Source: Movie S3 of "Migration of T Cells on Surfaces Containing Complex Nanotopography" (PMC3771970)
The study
The authors make polymer surfaces carrying nanoscale zigzag ridges and grooves (ridges 350 nm wide, grooves 700 nm wide, height 300 nm), coat them with the integrin ligand ICAM-1, and film mouse CD4+ T cell blasts (from DO11.10 T cell receptor transgenic mice) moving on them. They vary the side length and turning angle of the zigzags and test the role of lamellipodia.

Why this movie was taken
It is a representative example of a T cell treated with CK-636 (50 µM), an inhibitor of Arp2/3, which nucleates the actin branching that forms lamellipodia. The zigzag has 60 µm sides and a 45° turning angle. Single panel, differential interference contrast (DIC), grey, no fluorescence shown. In DIC, areas with differently oriented zigzag sides differ in brightness, so the boundary between darker and lighter areas marks an interface, the line formed by the turning points. Frames are 15 s apart; the printed clock (min:sec) runs from 00:00 to 08:00. Scale bar (white, top right) 20 µm.

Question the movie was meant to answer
How does a CK-636-treated T cell behave, in shape and movement, when it meets an interface where the groove direction changes?

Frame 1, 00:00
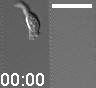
The system is a CD4+ T cell blast crawling on ICAM-1 over ridges and grooves much narrower than itself. LFA-1, its main integrin for ICAM-1, couples the actin network to the ridge tops and probably the groove walls. Normally, Arp2/3-branched actin pushes out a broad lamellipodium at the front, while myosin II contracts the rear and pulls up the uropod, the trailing tail. In other cells, grooves steer migration by favouring protrusion and adhesion along their length. CK-636 suppresses Arp2/3, so any protrusion must rely more on unbranched, formin-built filaments or on pressure from contraction. The test is whether a cell with a weakened lamellipodium can sense a bend in the grooves, and whether it turns, crosses or stalls there.

At this moment the cell is polarised and lies wholly on one side of the interface, several micrometres from it. It is about 20 µm long, with a thick, granular body holding the nucleus and organelles. A long, bent extension at one end is probably the uropod, and the short, flat, blunt protrusion at the other is probably the front. No wide fan-shaped lamellipodium is visible, consistent with Arp2/3 inhibition, though one frame cannot prove the cause or the direction of travel.

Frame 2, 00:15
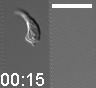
The cell is crawling with its blunt end leading, which confirms the earlier guess: the flat end is the front and the long extension is the uropod. Both ends have advanced about 3 µm in 15 s, roughly 12 µm/min, and cell length hardly changed, so protrusion and rear retraction are well matched. Myosin II contraction, with LFA-1 releasing ICAM-1 at the back, probably pulls the tail forward as fast as the front extends.

The front has also reshaped: its small flat flap has become a slanting edge that flares away from the interface and ends in a short point. The granular contents now lie closer behind it. CK-636 therefore has not stopped protrusion or locomotion. The edge could be built by residual Arp2/3 activity, formin-made filaments or contraction-driven pressure, which DIC cannot separate.

Travel is mostly parallel to the interface, still about 5 µm away, so the cell has not yet been tested by the bend.

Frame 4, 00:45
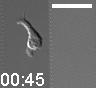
The cell keeps crawling parallel to the interface, but front and rear advance in unequal steps. In the first 15 s the tail pulls in by nearly 4 µm while the front gains about 3 µm, so the cell shortens slightly. In the next 15 s the tail slows to about 1.5 µm and the granular body front almost stops, while a thin, organelle-poor tongue extends about 2-3 µm ahead. Early contraction probably drove the body forward, then the leading edge resumed protrusion. Both ends average roughly 10 µm/min, so the earlier close matching holds only on average.

The tongue is narrow and set on the side away from the interface, so CK-636-treated cells can still build thin protrusions; its actin source remains unknown. A fine thread now trails from the uropod, perhaps a membrane tether still bound to ICAM-1, suggesting incomplete rear release. The body has drifted about 1 µm closer to the interface but still has not touched it.

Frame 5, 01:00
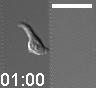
The cell has switched its protruding site from one side of the front to the other, turning toward the interface. The tongue on the far side has been withdrawn or absorbed into the advancing body, leaving a smooth edge about 2 µm behind its former tip. In its place a thin, organelle-poor protrusion has pushed out about 3-4 µm on the interface side, ending in a short point at or just short of the boundary. The granular body has shifted the same way, so the cell now points obliquely at the interface.

In other leukocytes, protrusions compete for actin machinery and membrane, and one often wins; that probably happened here, although guidance along the grooves could also bias the choice. Arp2/3 inhibition has not prevented rapid repolarisation of the front. The uropod advanced only about 1-2 µm and its trailing thread has nearly gone, perhaps released or retracted. The cell has not visibly crossed, so its response to the bend is only beginning.

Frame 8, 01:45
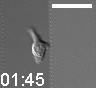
The cell probes the interface, fails to establish a lasting front there, and starts advancing parallel to it again. For about 30 s its forward edge along the interface stalls while a small rounded lobe swells from the interface-facing flank, followed by two lobes, the outer one reaching the boundary or slightly over it. Their smooth, round outlines suggest blebs: myosin II contraction pressurises the cytoplasm and pushes out membrane where the cortex is weak. In other cells, Arp2/3 inhibition favours blebbing, though curled ruffles remain possible here.

By 01:45 the lobes are gone, leaving only a pointed spike toward the interface, and a thin, organelle-poor protrusion has pushed about 4 µm in the original direction. The interface-side protrusion's earlier win was therefore temporary. Perhaps the lobes adhered too poorly to ICAM-1 to pull the body across, or the original grooves favoured the new front; one encounter cannot separate these. The uropod kept advancing about 2 µm per 15 s, shortening the cell to about 17 µm.

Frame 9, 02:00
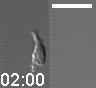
The cell gives up its last contact with the interface and concentrates protrusion in the front running parallel to it. The pointed spike that reached the boundary is gone, leaving a smooth flank about 2 µm short of the line. Cortical contraction probably pulled it in once its hold on ICAM-1 failed, though the advancing body could also have absorbed it.

Meanwhile the thin, organelle-poor front extends about 4 µm, with its sharpest edge on the side away from the interface, and the granular body follows by a similar distance. The uropod gains only about 2 µm, so the cell stretches back to about 20 µm, becomes more streamlined and swings its long axis parallel to the interface. The front distance is a minimum, because the clock may hide the tip.

Losing the side protrusion may have freed actin and membrane for the main front, or removed a sideways anchor. This strengthens the view that the interface probe was a failed side branch, but the cell could still try again.

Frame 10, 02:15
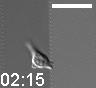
The cell reverses its choice again: it drops the front running parallel to the interface and builds a new one toward the boundary. The old leading protrusion has pulled back about 2 µm to a small, organelle-poor corner. From the opposite flank, a pointed protrusion has extended about 3-4 µm, just reaching over the interface by about 1 µm, with a second short spike beside it.

The rear moves fastest. The uropod tip travels about 6 µm, swinging away from the interface as it shortens its distance to the body, so the cell's axis turns by about 40° and now points obliquely at the boundary. The tail also looks blurred, so it may have lifted off ICAM-1, which would let contraction pivot it freely.

Repeated front switching within tens of seconds suggests that, with Arp2/3 inhibited, no protrusion dominates for long, though untreated cells are needed for comparison. The body has not crossed.

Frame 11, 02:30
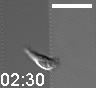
The cell begins crossing the interface: its new front holds this time and pulls the body after it. The two spikes of 02:15 have given way to a wider, thin, organelle-poor front about 5 µm across, reaching roughly 3-4 µm beyond the boundary. The granular body moves about 3 µm the same way, and its leading part now lies on the line. That the body follows suggests LFA-1 has gripped ICAM-1 on the far side, unlike in the first probe, though adhesion itself is not visible. The front's far edge is blurred, so part may be ruffling above the ridges.

The old front's last corner has gone, leaving a smooth flank, so one front now dominates. The uropod swings about 3 µm, mostly parallel to the interface, bringing the cell's axis closer to perpendicular to the line. Cell length stays near 18 µm. Weakened Arp2/3 activity therefore does not stop the front entering the differently oriented grooves, but full crossing is not yet shown.

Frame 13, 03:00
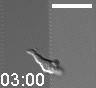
The cell keeps its foothold across the interface, but its front splits into two and its body has not followed through. By 02:45 a smooth, rounded lobe, perhaps a bleb or a curled ruffle, bulges from one side of the front, while a second protrusion reaches about 6 µm beyond the line. By 03:00 the lobe has shrunk to a knob and the second has broadened into a soft-edged pad, gaining little further distance past the line. This pad lies on the side of the original travel, so the front is veering obliquely, perhaps toward the new grooves.

The tail first advances about 3 µm, then its tip re-extends backward by 2-3 µm as a thin, kinked spike with a small side projection. It looks sharper than before, so it may have settled back onto ICAM-1. The granular body moves only about 2 µm and still straddles the line, while the cell stretches from about 18 to 22 µm. A front that holds and a rear that does not release probably put the cell under tension, so crossing is slow and incomplete.

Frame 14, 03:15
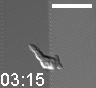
The cell reorganises its front beyond the interface while the rest of it starts to slip backward. The soft-edged pad pulls its lower margin back by about 3 µm, leaving a small, sharp spike, while the shrunken knob on the opposite side becomes a corner about 2-3 µm farther rearward. A thin, organelle-poor sheet about 7 µm wide now joins the two. Its crisp edge suggests it has flattened onto the ridges, perhaps through new LFA-1 bonds, so CK-636 has not prevented a fairly broad front. The veer suggested at 03:00 was not sustained.

The front still reaches only about 6-7 µm past the line, and the granular body still straddles it, but the body slips about 2 µm rearward along the interface. The uropod moves about 3-4 µm, nearer the interface but also backward relative to the original travel, and loses its kink and side projection, as though its rear grip slipped and tension between front and tail straightened it. Length (about 21 µm) and axis hardly change, so body and tail shift back together. Crossing has stalled, probably because the new front does not pull hard enough to hold the body against this slip.

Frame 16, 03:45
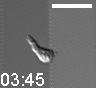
The cell loses its foothold beyond the interface and backs out. Its front collapses first: between 03:15 and 03:30 the thin sheet narrows and its tip pulls back about 2 µm, while the granular body stays put. By 03:45 the sheet is gone, leaving a blunt, crumpled end only about 2 µm past the line and a faint speck just ahead, perhaps a retraction remnant. The granular body now lies almost wholly on its original side.

During this second step the body and uropod both shift rearward by roughly 4 µm. The groove texture stays in register, so stage drift is an unlikely cause. The cell shortens from about 21 to 17 µm. LFA-1 bonds under the sheet probably failed under myosin II tension, letting the cell recoil toward a better-anchored rear; the start of a polarity reversal would look similar. The 02:30 crossing was therefore a temporary foothold, and the sheet's crisp edge at 03:15 did not mean lasting adhesion.

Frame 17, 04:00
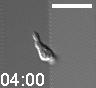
The cell keeps its original polarity and restarts its front at the interface, pivoting slightly instead of crossing. A pale, soft-edged, organelle-poor lobe about 3 µm across now sits on the boundary, at the corner of the body facing the original direction of travel, where the side of the cell was smooth at 03:45. This new front at the old leading end, with the opposite end still a narrow tail, weakens the polarity reversal offered at 03:45 and favours recoil. The lobe's blur suggests a bleb or ruffle not yet flattened onto ICAM-1.

The uropod tip swings about 3-4 µm, toward the interface and slightly rearward, while the granular body shifts only about 1 µm. The cell's axis rotates by roughly 13°, closer to parallel with the line, and its length returns to about 18 µm. The tail tip is probably loosely attached and pivots around a better-anchored body. The cell still reaches only 2-3 µm past the line, so crossing has not resumed.

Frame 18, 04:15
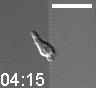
The cell's new front fails to pull it forward, and the body slips back toward the tail. The granular body retreats about 2 µm, mostly parallel to the interface and against the original direction of travel, while the uropod tip shifts back by only about 0.5 µm and rounds into a blunt knob. This difference is hard to explain by stage drift alone. The tail therefore seems the firmer anchor for now, with myosin II probably drawing the body toward it, which weakens the 04:00 idea of a loose tail pivoting around an anchored body.

The front lobe also pulls back about 1.5 µm but stays astride the boundary. It is now a crisp, rounded, organelle-poor bulge about 3 µm wide, pinched at its base, which favours a bleb over a spreading sheet, though a folded ruffle could look similar. The cell, about 18 µm long, reaches only about 2 µm past the line, so crossing remains stalled.

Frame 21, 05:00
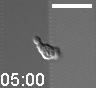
The cell drops another front on its original side and starts a second excursion across the interface. By 04:30 the rounded bulge has given way to a ragged front about 6 µm wide, lying mostly on the original side. Its rapid replacement fits a transient bleb or ruffle. By 04:45 this front has collapsed into a smooth body edge, and a soft, organelle-poor lobe has emerged from the interface-facing flank, reaching about 5 µm past the line.

By 05:00 the lobe has widened to nearly 6 µm along the interface without reaching farther, so it may be spreading onto the new ridges. Its blurred edge leaves firm LFA-1 adhesion unproven.

The uropod advances about 3 µm and rounds into a necked knob, while the granular body shifts only 1-2 µm and the cell shortens to about 15-16 µm. The tail was therefore only a temporary anchor at 04:15; contraction now probably draws it forward. Most of the body remains on the original side, so the cell has not crossed.

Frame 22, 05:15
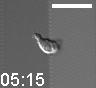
The cell fills its lobe beyond the interface instead of extending it, while the body slips back against the original direction of travel. The front still reaches about 5-6 µm past the line, but the pale lobe has merged into a continuous rounded margin, and granular cytoplasm now lies about 1 µm farther across. Contraction-driven flow into the lobe would explain this, as would partial folding of the lobe into the body.

The granular body shifts roughly 3 µm rearward along the interface, the uropod tip only about 2 µm. Unequal shifts over a groove texture that stays in register make stage drift an unlikely cause, so body and tail are drawing together and the cell shortens slightly to about 15 µm. The uropod's round knob has narrowed to a taper, perhaps as its contents were squeezed forward. A faint, blurred shadow on the rearward side of the front may be a thin ruffle above the ridges. More of the body now straddles the line, but the cell has not crossed.

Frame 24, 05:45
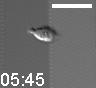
The cell abandons its second excursion and reverses along the interface. By 05:30 a squarish, organelle-poor sheet about 4-5 µm wide opens where the faint shadow lay on the front's rearward side, supporting the earlier ruffle reading. By 05:45 the sheet has shrunk to a tapered, blurred edge, reaching about 3-4 µm past the line.

The granular body moves about 2 µm and then 4 µm toward that side, against the original travel, and ends mostly on its original side. The groove texture at the interface appears fixed, making drift a less likely cause.

The uropod barely moves at first, then retreats about 2-3 µm away from the line and sharpens. Body and tail therefore move back together, at about 15 µm length, so the tail-to-body shortening suggested at 05:15 did not continue. Myosin II contraction probably broke weak LFA-1 bonds beyond the line, while the sheet may have biased the retreat; lifting of a poorly attached cell could also contribute. A second foothold has failed, leaving the cell nearly perpendicular to the line.

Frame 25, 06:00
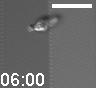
The cell starts a third excursion across the interface, now aimed obliquely back against its original travel. A soft, organelle-poor lobe, about 5 µm long and 3 µm wide, extends beyond the rearward side of the old front and reaches about 4-5 µm past the line. The granular body follows roughly 4 µm parallel to the interface but also slips about 1 µm away from it, ending wholly on its original side.

This supports the 05:45 idea that the rearward sheet biased the reversal. A waist separates the smooth lobe from the granular body, so contraction-driven blebbing is plausible, but a thick ruffle could look alike and its blur leaves LFA-1 grip unproven.

The uropod tip moves only about 1 µm and changes from a sharp taper into a pale, pinched knob, perhaps also inflated by cortical pressure. With the tail nearly still and the lobe extending, the cell lengthens from about 15 to 18 µm and pivots. It is probing the new grooves again without crossing.

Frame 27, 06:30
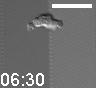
The cell continues its third excursion across the interface, but turns its front back toward the original direction of travel. By 06:15 the waist behind the lobe has gone, and a blurred front about 6-7 µm wide spans that area, reaching about 4 µm past the line. By 06:30 a narrower, crisper protrusion points obliquely the other way and reaches about 6 µm past, while the front's rearward corner has become a rounded shoulder at the boundary. The 06:00 lobe was therefore a transient front, and its rearward aim did not last.

The granular body follows, filling the former waist and straddling the line, while its trailing flank shifts about 2 µm rearward. The body looks broader and its edges sharper, so it may have flattened onto ICAM-1, though better focus could contribute.

The uropod tip hardly moves and the pinched knob becomes a ragged, flared end, probably still attached. Cytoplasm has advanced without rear release, so crossing is incomplete.

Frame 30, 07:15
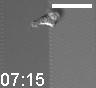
The cell replaces its third front with a thick, rounded one that faces obliquely against the original travel, so the turn noted at 06:30 did not last. At 06:45 the pointed protrusion still reaches about 6 µm past the line, while a soft bump appears on the rearward side. By 07:00 the point has pulled back about 3 µm, and a blurred lobe swells at that side.

By 07:15 this lobe has grown into a bulge with curved internal contours and a broad, diffuse shadow, reaching at least 4 µm past the line; the scale bar may hide its tip. It probably rises above the ridges as a bleb or folded ruffle, so it may grip ICAM-1 poorly.

The granular body edges about 2-3 µm toward the new side in two steps, with a small slip at 07:00 between them, and the uropod advances about 2 µm, mostly before 06:45, then narrows behind it. The rear has therefore partly released, probably under myosin II pull, and the cell shortens to about 16 µm. Nearly half of its outline now lies beyond the line, but crossing remains incomplete.

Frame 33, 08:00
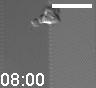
The cell makes its farthest reach across the interface, then partly withdraws, so the movie ends with the crossing incomplete. By 07:30 a second lobe pushes out beside the rounded bulge, about 8 µm past the line, with a cleft behind it. By 07:45 the cleft has filled and the two form one broad, thick front, with slightly more than half of the cell's outline beyond the line. Cytoplasm flowing into a bleb could do this, as could a spreading ruffle. By 08:00 that front has pulled back about 3 µm into a straight, oblique edge, and the body slips 1-2 µm, mainly back toward its original side.

The uropod hardly advances. It rounds into a roughly 4 µm knob on a narrow neck, then slips back about 1 µm, so the partial rear release at 07:15 did not continue. Weak grip ahead and a lagging tail probably keep the cell straddling the line.

Over eight minutes, this CK-636-treated cell stays motile and enters the new grooves repeatedly, but sustains no front there. Untreated cells are needed to attribute that to Arp2/3 loss.

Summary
This T cell moves by coupling cortical actin and myosin II contraction to ICAM-1 through LFA-1, all inferred because DIC shows only shape. From 00:15 to 02:00 the CK-636-treated cell crawls at about 7 µm/min net near the interface, tail following front, with a failed probe of the boundary from 01:00 to 01:45. At 02:15 it redirects its front to the interface, and from 02:30 to 03:15 it builds and holds a foothold up to 6-7 µm beyond while the body straddles the line. The body begins slipping back by 03:15, and the cell recoils by 03:45. A second excursion (04:45-05:15) fails by 05:45. A third begins at 06:00; its fronts keep changing, and at 07:30-07:45 it reaches about 8 µm across with just over half of the cell's outline beyond the line, before partly withdrawing. At 08:00 the body straddles the line and a rounded uropod remains behind. The body has also moved back along the interface to about its starting level or slightly past it. Protrusion thus persists, but fronts rarely last and the rear releases irregularly.

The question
The movie answers this partly. At the interface this CK-636-treated cell does not turn cleanly or cross. It keeps moving, but its net progress falls to about 3 µm/min after 02:00 as it extends changing protrusions, pivots and enters the new grooves repeatedly without moving its whole body over. Its shape goes from elongated, about 20 µm (00:00, 02:00), to a shorter, oblique or irregular form, often 15-18 µm but about 22 µm at 03:00; its axis swings from parallel to the line at 02:00 to about 70° from it at 02:45, and is nearly perpendicular at 05:45. The frames at 02:15-03:45, 04:45-05:45 and 06:00-08:00 show the three excursions. In the paper's crossing example (Movie S1, not described as drug-treated), the whole cell passes an interface of the same geometry within about 45 s; Movie S2 shows another cell moving along an interface behind a broad front. One cell per condition cannot show how typical this is, nor whether Arp2/3 loss causes it, and the film ends before the outcome.

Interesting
First, the thin fronts of the early crawl often give way to smooth, rounded lobes at the interface (01:15-01:30, 04:15, 06:00, 07:15). The cell may shift toward pressure-driven blebbing when protrusions grip poorly. In other T cells, partial loss of Arp3 makes transient blebs dominate the leading edge [PMC7028084]. Confidence is moderate; ruffles could look similar. Imaging membrane and cortical actin, with and without myosin II inhibition, would test this.

Second, after 03:00 the body travels back along the interface while the uropod stays on the original side. Retreat may therefore reflect recoil and sideways fronts instead of a full front-rear swap. On micrometre-high ramps, CK636-treated T cells instead largely kept their direction and bent little [PMC5599526], so this repeated redirection may be particular to this surface or this cell. Confidence in the reversal is fairly high, in its mechanism low. Fixed fiducial marks, uropod markers and traction imaging would help.

Third, the grooves probably run close to the interface. Neighbouring interfaces lie only about 23 µm apart although the sides are 60 µm long, so each side should lie about 23° from the line, and 45° would be the angle enclosed by adjoining sides. Early travel averaged about 17° from the line, heading slightly toward it, which fits guidance along the grooves if they tilt that way; if they tilt the other way the mismatch is about 40°. In the first case, following the new grooves away from the line would need a near reversal along it, as the obliquely rearward lobes at 06:00 and 07:15 might suggest. Confidence is low because the grooves are not resolved. Imaging groove direction and tracking many treated and untreated cells would test it.

